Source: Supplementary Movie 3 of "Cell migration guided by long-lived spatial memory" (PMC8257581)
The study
The authors follow single, isolated epithelial cells for long periods on narrow printed lines of fibronectin, where a cell can move or extend only along one axis, and ask what governs its movement and front-back polarity. Cells are treated with mitomycin C beforehand to stop division.

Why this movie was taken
To follow polarity in a living cell. One MDCK (dog kidney epithelial) cell on a 20 µm wide track expresses PBD-YFP, a fluorescent reporter that binds active Rac1 and Cdc42, two activators of actin protrusions. A locally brighter signal is used as a proxy for active, protruding regions. It is a single panel showing fluorescence intensity in false colour, apparently from dark blue (low) to yellow-white (high); the track itself is not visible. Imaging is spinning-disk confocal, focused on the basal plane of the cell. The printed clock runs from 00:00 to 44:00, apparently hours:minutes, so about 12 min per frame over 221 frames (the methods state 6-10 min). Scale bar 50 µm.

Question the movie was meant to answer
How is the polarity signal distributed along the cell over time, and how does this relate to the cell's shape and movement?

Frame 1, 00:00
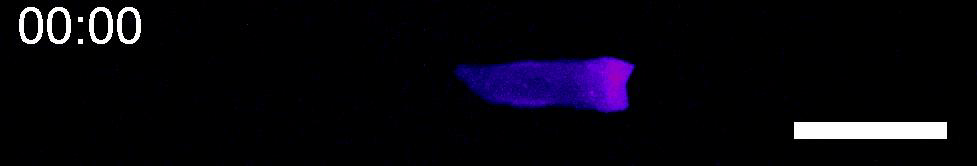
A single MDCK cell, confined to a fibronectin line, can spread or crawl only along one axis, so its front-back polarity reduces to a contest between two ends. In migrating cells generally, active Rac1 and Cdc42 drive branched actin assembly and new integrin adhesions at the front, while actomyosin contraction detaches and retracts the rear. PBD-YFP binds the active GTPases, so local enrichment marks where protrusion is being promoted. With division blocked and no neighbours to provide cues, the experiment asks whether this cell keeps one front, builds two or switches between them, and how its length and movement follow.

The cell already looks polarised. It is stretched to roughly 60 µm, and PBD-YFP is concentrated in a band at its broad end, falling to a lower, fairly even level through the body and into the tapered opposite end. That pairing suggests a front at the broad end and a narrowing rear. The broad edge is concave between two corners, probably held by adhesions near the track margins, so it may not be advancing strongly at this instant. Without a volume marker, a thicker region could also contribute to the brightness, and one frame cannot show movement; displacement toward the broad end would support this reading.

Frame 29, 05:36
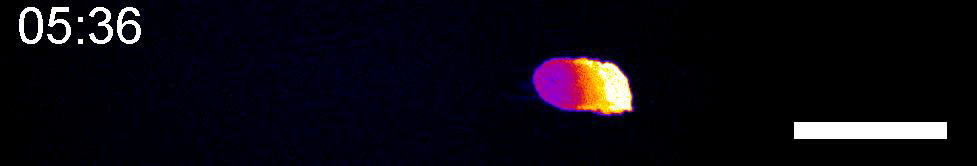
The cell is not keeping one front: its polarity repeatedly reverses, and it shuttles along the track with a clear rhythm. It first travels about 30 µm toward its PBD-YFP-rich end, supporting that end as the front, but by 01:00 the enrichment has moved to the opposite pole and the cell heads back. At 01:48 both ends are enriched, consistent with two competing Rac1/Cdc42 domains during a switch. It turns six times by about 05:15, each later trip carrying the cell centre about 50-60 µm, and a round trip shortens from over 2 h to about 1.5 h. The enriched pole flips within about 8 min of each turn, so at 12 min sampling polarity and travel switch together and neither can be shown to lead.

The cell is about 60 µm long at first and again at 02:24, during its slowest trip, but from 03:00 it is mostly a compact 29-43 µm, probably because its rear now retracts readily. PBD-YFP brightens even in the body, so thickening or higher expression may contribute; the contrast between poles is the safer readout.

The turns recur in nearly the same two places. An intrinsic oscillator, a track boundary, or a change the cell left on its substrate could explain this; whether the range later grows would help discriminate.

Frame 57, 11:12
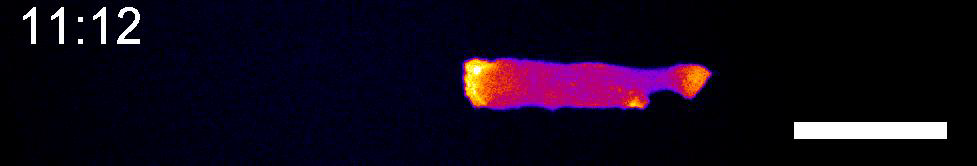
The cell keeps reversing as a compact, single-front crawler for most of this interval, then stretches into a two-ended state. It turns seven more times between 06:00 and about 10:15, roughly every 40 min and over the same 50-60 µm, so the shuttling is close to a regular oscillation. PBD-YFP dominates one pole at a time and changes pole at each turn. By 08:24 the cell is already on its way back: its new front has advanced about 25 µm in 12 min while a long, PBD-poor tail still sits at the turning point, so the old front has become the rear. At some turns, as at 07:36 and 09:00, both poles are briefly enriched before one wins.

The last turn does not complete. From 10:24, with both poles enriched, a new front runs about 42 µm in 36 min, but the old front keeps its hold, thins behind a neck by 10:48 and stays PBD-YFP-rich. By 11:12 the cell spans about 80 µm, enriched strongly at the new front and more weakly at this flared tip. Probably the old pole stayed adhered and kept, or regained, Rac1/Cdc42 activity, so the poles now pull against each other. Slow rear detachment alone would not readily explain the tip's enrichment. Its weaker peak could reflect a shared limited pool of active GTPase or simply a thinner cell.

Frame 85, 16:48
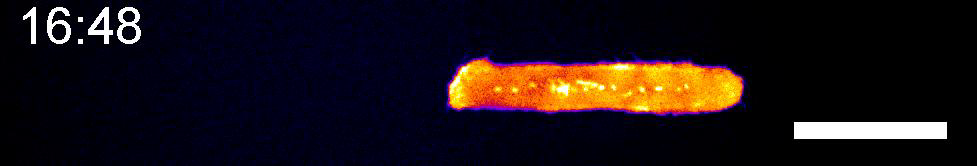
The cell has stopped shuttling and settled into a stretched, two-ended state. The flared tip recovers from its thin neck: by 12:12 it has filled the track width, advanced about 11 µm and taken over as the PBD-YFP-rich pole, while the opposite pole dims but stays in place. This supports the earlier reading that the tip was a protrusive end rather than only a slowly detaching tail.

The dim pole then regains signal and edges outward about 5 µm. Both poles are strongly enriched at 15:00 and 15:48, and more weakly at 16:48. The cell lengthens from about 80 to 96 µm, but after 12:12 neither end moves more than about 5 µm. Probably two adherent fronts now pull in near balance, so Rac1/Cdc42 activity persists without net migration. Greater length may help keep the domains independent, though length could equally be their product.

The body also brightens, so expression or thickness may contribute. The midline puncta, possibly vesicles or reporter aggregates, remain unidentified.

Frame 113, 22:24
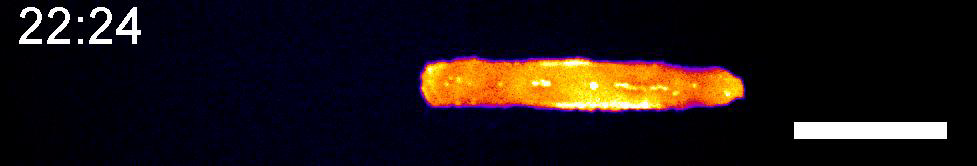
The cell holds its stretched, two-ended state for another five and a half hours, so the stall looks stable rather than a pause between trips. It lengthens from about 96 to 105 µm, almost entirely because one pole creeps outward about 9 µm, mostly by 20:36. The opposite pole ends where it began, but not by standing still: it narrows behind a neck at 18:48, slips back about 6 µm by 19:12 with faint fibres left ahead of it, and re-extends by 19:36. PBD-YFP is enriched at both poles, most clearly as bright rims at 20:00, less evenly at 21:24 and only weakly at 22:24.

At 19:36 the creeping pole carries fine, filopodium-like spikes, while the neck behind the other pole is still present; it has largely refilled by 20:36. Probably contraction or pulling from the advancing end broke some adhesions at the slipping tip, and continuing Rac1/Cdc42 activity rebuilt its hold before it became a rear. The stall thus seems to be maintained by local failure and repair.

PBD-YFP dims throughout the cell at 17:48, then clips at 19:36, so these swings probably reflect focus, thickness or illumination and should not be read as polarity. Bright mid-body margins persist late on; thickness there could contribute.

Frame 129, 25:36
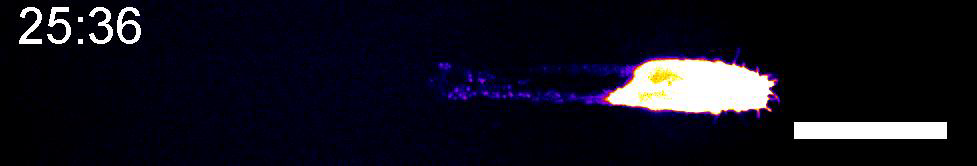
The stretched, two-ended state collapses: one pole finally lets go, and the cell becomes a compact crawler with one front. By 24:00 the tapered pole has drawn back about 6 µm, yet its tip is enriched in PBD-YFP, and by 24:36 it has re-advanced about 8 µm. Meanwhile the cell narrows and dims behind the opposite, blunt pole. That pole starts peeling off by 25:00, then its edge recoils about 50 µm in 36 min while the front gains only about 8 µm. Length falls from about 108 to 56 µm.

Probably the winning front added tension, and contractility broke the losing pole's adhesions. The faint punctate trail along its former margins fits retraction fibres or membrane left behind.

The releasing pole brightens too at 25:00, so loss of Rac1/Cdc42 activity there is not shown; contraction and thickening probably contribute. The clipped signal at 25:36 hides polarity, though leading spikes and advance identify the front. The stall was therefore long-lived but metastable.

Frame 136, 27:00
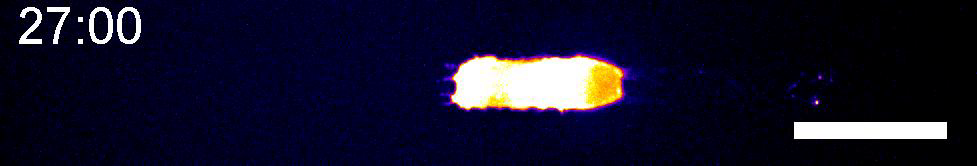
The compact cell reverses by building a new front at its old rear, then pulling the former front free. The rear first catches up, shortening the cell to about 41 µm; by 26:00 it has become broad and blunt although the opposite end still bears spikes. It then advances about 38 µm by 26:24, stretching the cell across a thin neck to about 104 µm by 26:36. PBD-YFP is much stronger in this new front than in the old one, which keeps only a brighter rim and gains about 9 µm. The old front then recoils about 70 µm in 24 min, leaving puncta, and the neck refills.

Probably the new Rac1/Cdc42 domain won, and stretch plus contractility broke the weaker adhesions. Clipping before 26:24 hides whether the reporter switched first; the broad, bright mid-cell domain at 26:36 could be protrusive or simply thick.

Before turning, the old front had reached about 30 µm beyond the limit it kept at that end throughout the earlier shuttling and stall, so no fixed track boundary stood there. The new front runs back along the punctate trail at over 1 µm/min, consistent with previously occupied substrate favouring protrusion, though correlation alone cannot prove it.

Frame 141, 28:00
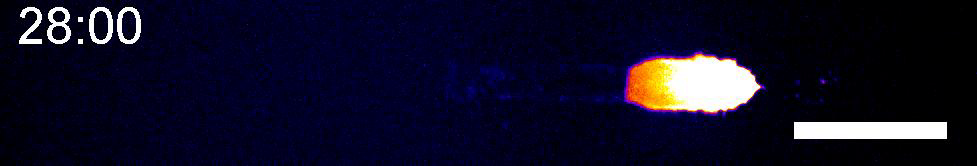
The cell reverses again within an hour, this time from its most compact state and without a prolonged two-ended stall. By 27:24 the rear has drawn in about 36 µm while the front gains only about 10 µm, so the cell shortens to roughly 30 µm. PBD-YFP is then enriched at both poles around a dimmer middle. By 27:36 the old rear has become the strongly enriched front and the old front a dim, thin tail. Rac1/Cdc42 activity may therefore already be high at the future front when the cell turns, but compaction of the retracted rear could give the same signal, and 12 min sampling cannot show which comes first.

The new front advances about 80 µm in 36 min, while the tail lags, then recoils about 46 µm after 27:48. Probably its few remaining adhesions give way under contractile tension. The tail's bright bulb could be compacted cytoplasm rather than a rival front.

The cell is retracing its recent path toward the older puncta, so preference for previously occupied substrate remains plausible. Its front now tapers, but PBD-YFP still favours it.

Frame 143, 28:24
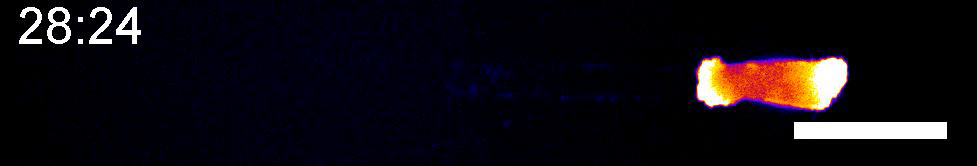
The cell is braking and apparently building a second front at its old rear, before that rear has moved backward. In the first 12 min it still crawls as one unit, with its front gaining about 21 µm behind a few filopodium-like spikes and its rear keeping pace. In the next 12 min the front gains only about 7 µm and the rear about 4 µm, while the rear changes from dim and tapered to blunt, broad and strongly enriched in PBD-YFP. The body dims at the same time, so a general brightness change cannot explain the new pole, though thickening of the retracted rear could contribute.

Probably Rac1/Cdc42 activity has risen at the rear while the original front keeps a narrower domain, and opposing traction slows travel. The cell is only about 49 µm long, so great length is not needed for two domains, although it may help them last.

The front slows around the far edge of the older puncta, consistent with reluctance to leave previously occupied substrate; a track boundary would look the same.

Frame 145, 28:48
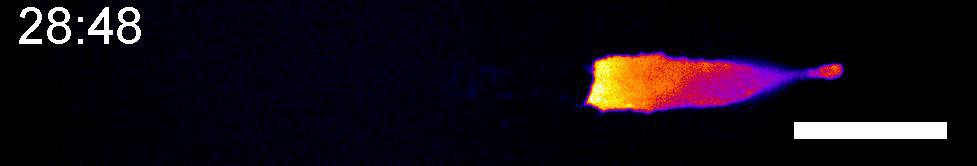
The cell completes the reversal it was preparing: the old rear becomes the working front and the former front is reduced to a trailing anchor. The pole that became enriched in PBD-YFP at 28:24, while nearly stationary, advances about 22 µm in the next 12 min and another 14 µm by 28:48. This strengthens the reading that Rac1/Cdc42 activity rose there before travel reversed, and makes thickening alone a weaker explanation.

The former front hardly moves, so the cell stretches from about 49 to 84 µm. It first loses much of its PBD-YFP, keeping enrichment mainly at two corners beside a concave edge, then collapses into a small tip beyond a thin neck. Probably protrusive activity there has failed and tension has peeled most of its adhesions, leaving a few holding; its modest brightness could be residual activity or compacted cytoplasm.

The cell again runs back over ground it has just crossed, consistent with a preference for previously occupied substrate.

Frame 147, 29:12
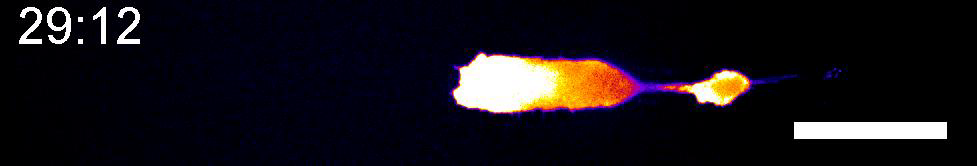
The cell now runs as a strong single front, and its former front finally gives way, though not as a passive tail. The leading pole advances about 22 µm and then 21 µm in successive 12 min steps, an almost steady pace, so the tail's anchorage is not holding it back much. The tail tip moves about 13 and then 17 µm the same way, leaving puncta and a thin thread at its old anchor. This fits contractile tension peeling off the last adhesions and pulling out a retraction fibre.

The tail also swells: by 29:00 the small tip has become a ragged, PBD-YFP-rich flare, and by 29:12 a lobed bulb, brightest on the side facing the body. Compacted cytoplasm could explain part of this, but the irregular widening suggests residual or renewed Rac1/Cdc42 activity, so my earlier view that protrusion had failed there may be too strong.

The whole cell brightens and the front clips, so pole strengths cannot be compared.

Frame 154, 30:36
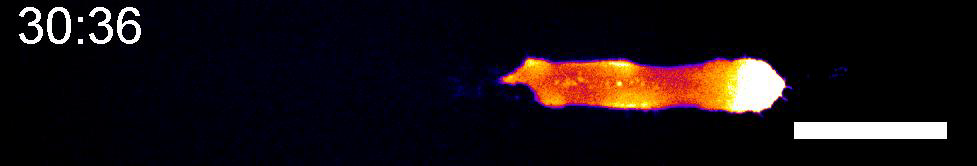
The cell reverses again, and this time the tail it has just reeled in becomes the new front. The swollen tail bulb rejoins the body by 29:36, recoiling about 40 µm in 24 min, while the leading pole slows to about 7 µm and then 1 µm. PBD-YFP is then split between a narrow band at the stalled front and a broad domain near the retracted rear, whose edge is still concave. By 30:00 the old rear has advanced about 23 µm and is strongly enriched, while the old front is dim but in place. This supports renewed Rac1/Cdc42 activity in the tail, although compaction probably added signal.

The losing pole does not fail smoothly. It narrows, re-extends about 6 µm as a flared tip by 30:24, then recoils about 21 µm, leaving faint residue. Probably a weak protrusion briefly re-anchored before contractile tension broke it.

The new front, meanwhile, advances about 30 µm from 30:00 over ground it has used before. It has covered only the first of the puncta its tail left, with the main group still about 15 µm ahead, so a preference for previously occupied substrate remains consistent but is not tested by this step.

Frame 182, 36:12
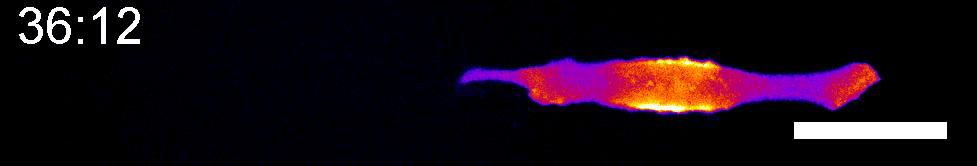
The cell leaves its single-front state and becomes two-ended again, more stretched and much less steady than in the first stall. The leading pole advances about 25 µm by 31:36. The losing pole recoils about 22 µm by 31:12, but then re-flares, regains PBD-YFP and extends about 25 µm the other way by 32:24. My reading at 30:36 of that pole as a failing protrusion was therefore premature.

The cell reaches about 140 µm by 32:48, then its length swings between about 97 and 143 µm as either pole slips and recovers. A pole draws out thin and dim, snaps back, becomes broad and PBD-YFP-rich within 12-24 min, and extends again. One recoils about 17 µm by 33:48; the other loses about 28 µm in the 12 min before 34:48, leaving puncta, and regains nearly all of it by 35:24. Probably stretch breaks a thinning pole's adhesions and Rac1/Cdc42 activity then rebuilds the protrusion, although compaction after recoil adds signal. By 36:12 one pole is again a dim, thin tail, so it may be losing its hold.

From 31:36, ragged, enriched lobes also line the mid-body and often sit on opposite margins in successive samples. They are probably lateral protrusions that help refill necks, although body thickness contributes. Polarity is thus not strictly two-domained.

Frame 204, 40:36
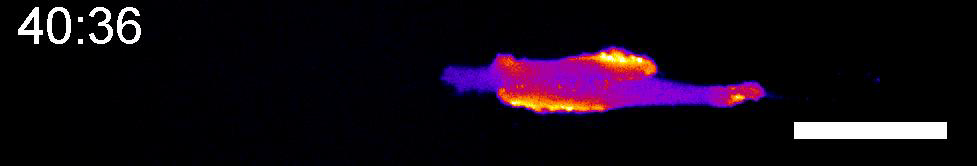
The two-ended state persists for about three more hours, then one pole begins to lose ground by repeated slipping. The thin tail lets go only partly: by 36:48 it has recoiled about 18 µm, leaving a punctum, and by 37:12 its tip has re-flared with PBD-YFP. So my suspicion that this pole was losing was only briefly right. From 38:24 it fills the track width and advances about 25 µm in 84 min.

The opposite pole, strongly enriched at 37:00, holds its most extended position until 38:36 and then fails in steps. Four times, about 36 min apart (38:36, 39:12, 39:48 and 40:24), it is drawn out into a thin, dim tip; each time it then recoils, by about 13-24 µm. After the first three recoils it is again broad and PBD-YFP-rich and regains only part of the loss, so it ends about 38 µm back and the cell shortens to about 106 µm. This looks like stick-slip: probably the recovered rival adds traction, adhesions at the thinned tip break, and renewed Rac1/Cdc42 activity restarts the protrusion.

The outcome is unsettled. At 40:36 the advancing pole has stalled, dim and ragged, while the recoiling tip remains enriched. The strongest PBD-YFP lies along the body margins, in ragged lobes, one facing the recoiling pole. These are probably lateral protrusions competing with both poles, although thickness may contribute.

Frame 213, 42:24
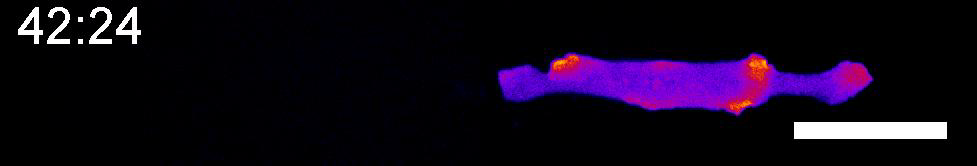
The cell stays two-ended, but the balance tips: the pole that had been losing ground becomes the leading one. It first draws in about another 10 µm, still a thin tip at 40:48, while the opposite pole holds its place, flared and strongly enriched. By 41:00 the recoiled pole is broad and PBD-YFP-rich, and by 41:12 it fills the track width and is the brighter of the two. It then advances about 39 µm by 42:00, stretching the cell to about 145 µm between two thin necks. The opposite pole narrows, briefly re-extends, then recoils about 20 µm by 42:12. Probably the renewed Rac1/Cdc42 domain added tension that overcame the rival's adhesions.

The ragged, enriched lobes change margin and position within 12 min. Shoulders beside the leading neck at 41:36 are followed at 41:48 by a broad, enriched sheet beside the narrow tip. Lateral protrusions may therefore travel outward and rebuild thinning poles, though the sampling cannot track one lobe.

The leading tip crosses its older puncta and stalls close to the furthest point it had reached some four hours earlier, again consistent with substrate memory or a boundary.

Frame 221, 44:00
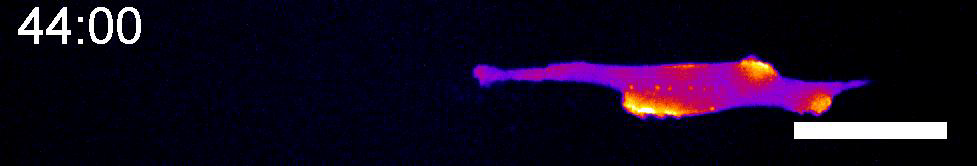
The cell ends the movie still stretched and unresolved, with Rac1/Cdc42 activity split among several sites rather than owned by one front. Its length fluctuates between about 100 and 135 µm without net travel, so the tipping balance I described at 42:24 did not last. One pole extends and recoils by about 6-14 µm: after a sharp recoil at 43:24 it re-flares by 43:36, then draws out again into a thin tail. The opposite pole slips back about 14 µm by 43:36, where both poles are drawn in and bright; it is broad and PBD-YFP-rich at 43:48 but thins to a thread by 44:00, beside an enriched lobe.

Ragged lateral lobes often carry the strongest PBD-YFP. One spans nearly 50 µm of one margin at 43:00; a similar one lines the other margin at 43:12, dominance switches back by 43:24, and by 44:00 it has changed sides twice more. Probably these protrusions spread onto free fibronectin beside the narrowed cell, stopping near the track edges. They may be travelling activity waves, but the margin changes about once per 12 min sample, so movement cannot be separated from fresh initiation, and thickness may add signal. Sideways protrusion probably rebuilds necks without producing travel along the track.

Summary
An isolated MDCK cell on a narrow line moves according to which of its ends sustain Rac1/Cdc42 activity, marked by PBD-YFP, and probably which adhesions yield to contraction. It begins with one enriched front (00:00) and shuttles until about 10:12 as a mostly compact crawler, turning 13 times over the same 50-60 µm and settling to a round trip of about 1.5 h. The enriched pole changes at every turn. By 11:12 it has stretched, and from about 12:12 to 24:36 two poles persist with little net travel (22:24). One pole then detaches, and from 25:36 to 30:36 the cell again crawls and reverses, its front first reaching about 30 µm beyond its old limit. From about 31:36 it is two-ended once more, up to about 145 µm long, but less steady: its poles repeatedly thin, recoil by 10-28 µm and recover, and enriched lateral lobes join the contest. At 44:00 no front has won. Probably opposing traction stalls the cell, while adhesion failure at one pole frees it to move. Forces and adhesions were not imaged.

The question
The movie answers this well for shuttling and partly for the stalls. When compact and travelling, the cell usually has one dominant PBD-YFP domain at its leading end, and the difference between poles follows the direction of travel closely. The enriched pole flips within about 10 min of each turn, so 12 min sampling does not show which comes first; the reversal at 28:24, where the retracted rear is enriched before it has moved backward, is the best hint that polarity can lead. When stretched and stalled, the cell often has enrichment at both ends, although at 22:24 this is weak. Length alone does not set the pattern: at 28:24 a cell of about 49 µm has two domains. By 44:00 enrichment lies mainly in lateral lobes, without net travel. Cause remains unproven: this is one cell, PBD does not separate Rac1 from Cdc42, and thickness, clipping and brightness drift affect the signal.

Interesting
1. The cell turns near its earlier limits for hours and runs back over used ground, yet its range at one end grows by about 30 µm at 26:00 and further later, so a fixed boundary at the first limit is excluded. A deposited footprint may favour protrusion on used ground. In the study's companion phase-contrast movie, a cell on a control track stays within about 50 µm over 15 h, while one on a conditioned track travels about 1 mm. That fits a footprint, though it is one cell each. Moderate to good confidence. Mitomycin C could contribute, since it raises laminin-332 deposition in corneal epithelial cells [PMC6761181]. Test with matrix staining, matrix removal and untreated cells.

2. Ragged, enriched lobes appear from about 31:36 and tend to swap margins from one 12 min sample to the next (43:00-44:00), probably filling free fibronectin beside the narrowed cell. They could be travelling Rac1/Cdc42 waves that rebuild poles. Moderate confidence in protrusion, low in waves, since the sampling may alias a faster rhythm. Test with sub-minute imaging, a volume marker, separate Rac1 and Cdc42 sensors, and narrower tracks.

3. One losing pole slips in steps about 36 min apart (38:36-40:36), alternately a thin, dim tip and a broad, enriched one. Recoil may itself restart Rac1/Cdc42 activity at a pole, through released tension or freed substrate. Low to moderate confidence, since compaction also brightens a recoiled tip. Test by cutting a stretched pole with a laser and following a Rac1 sensor against a volume marker.

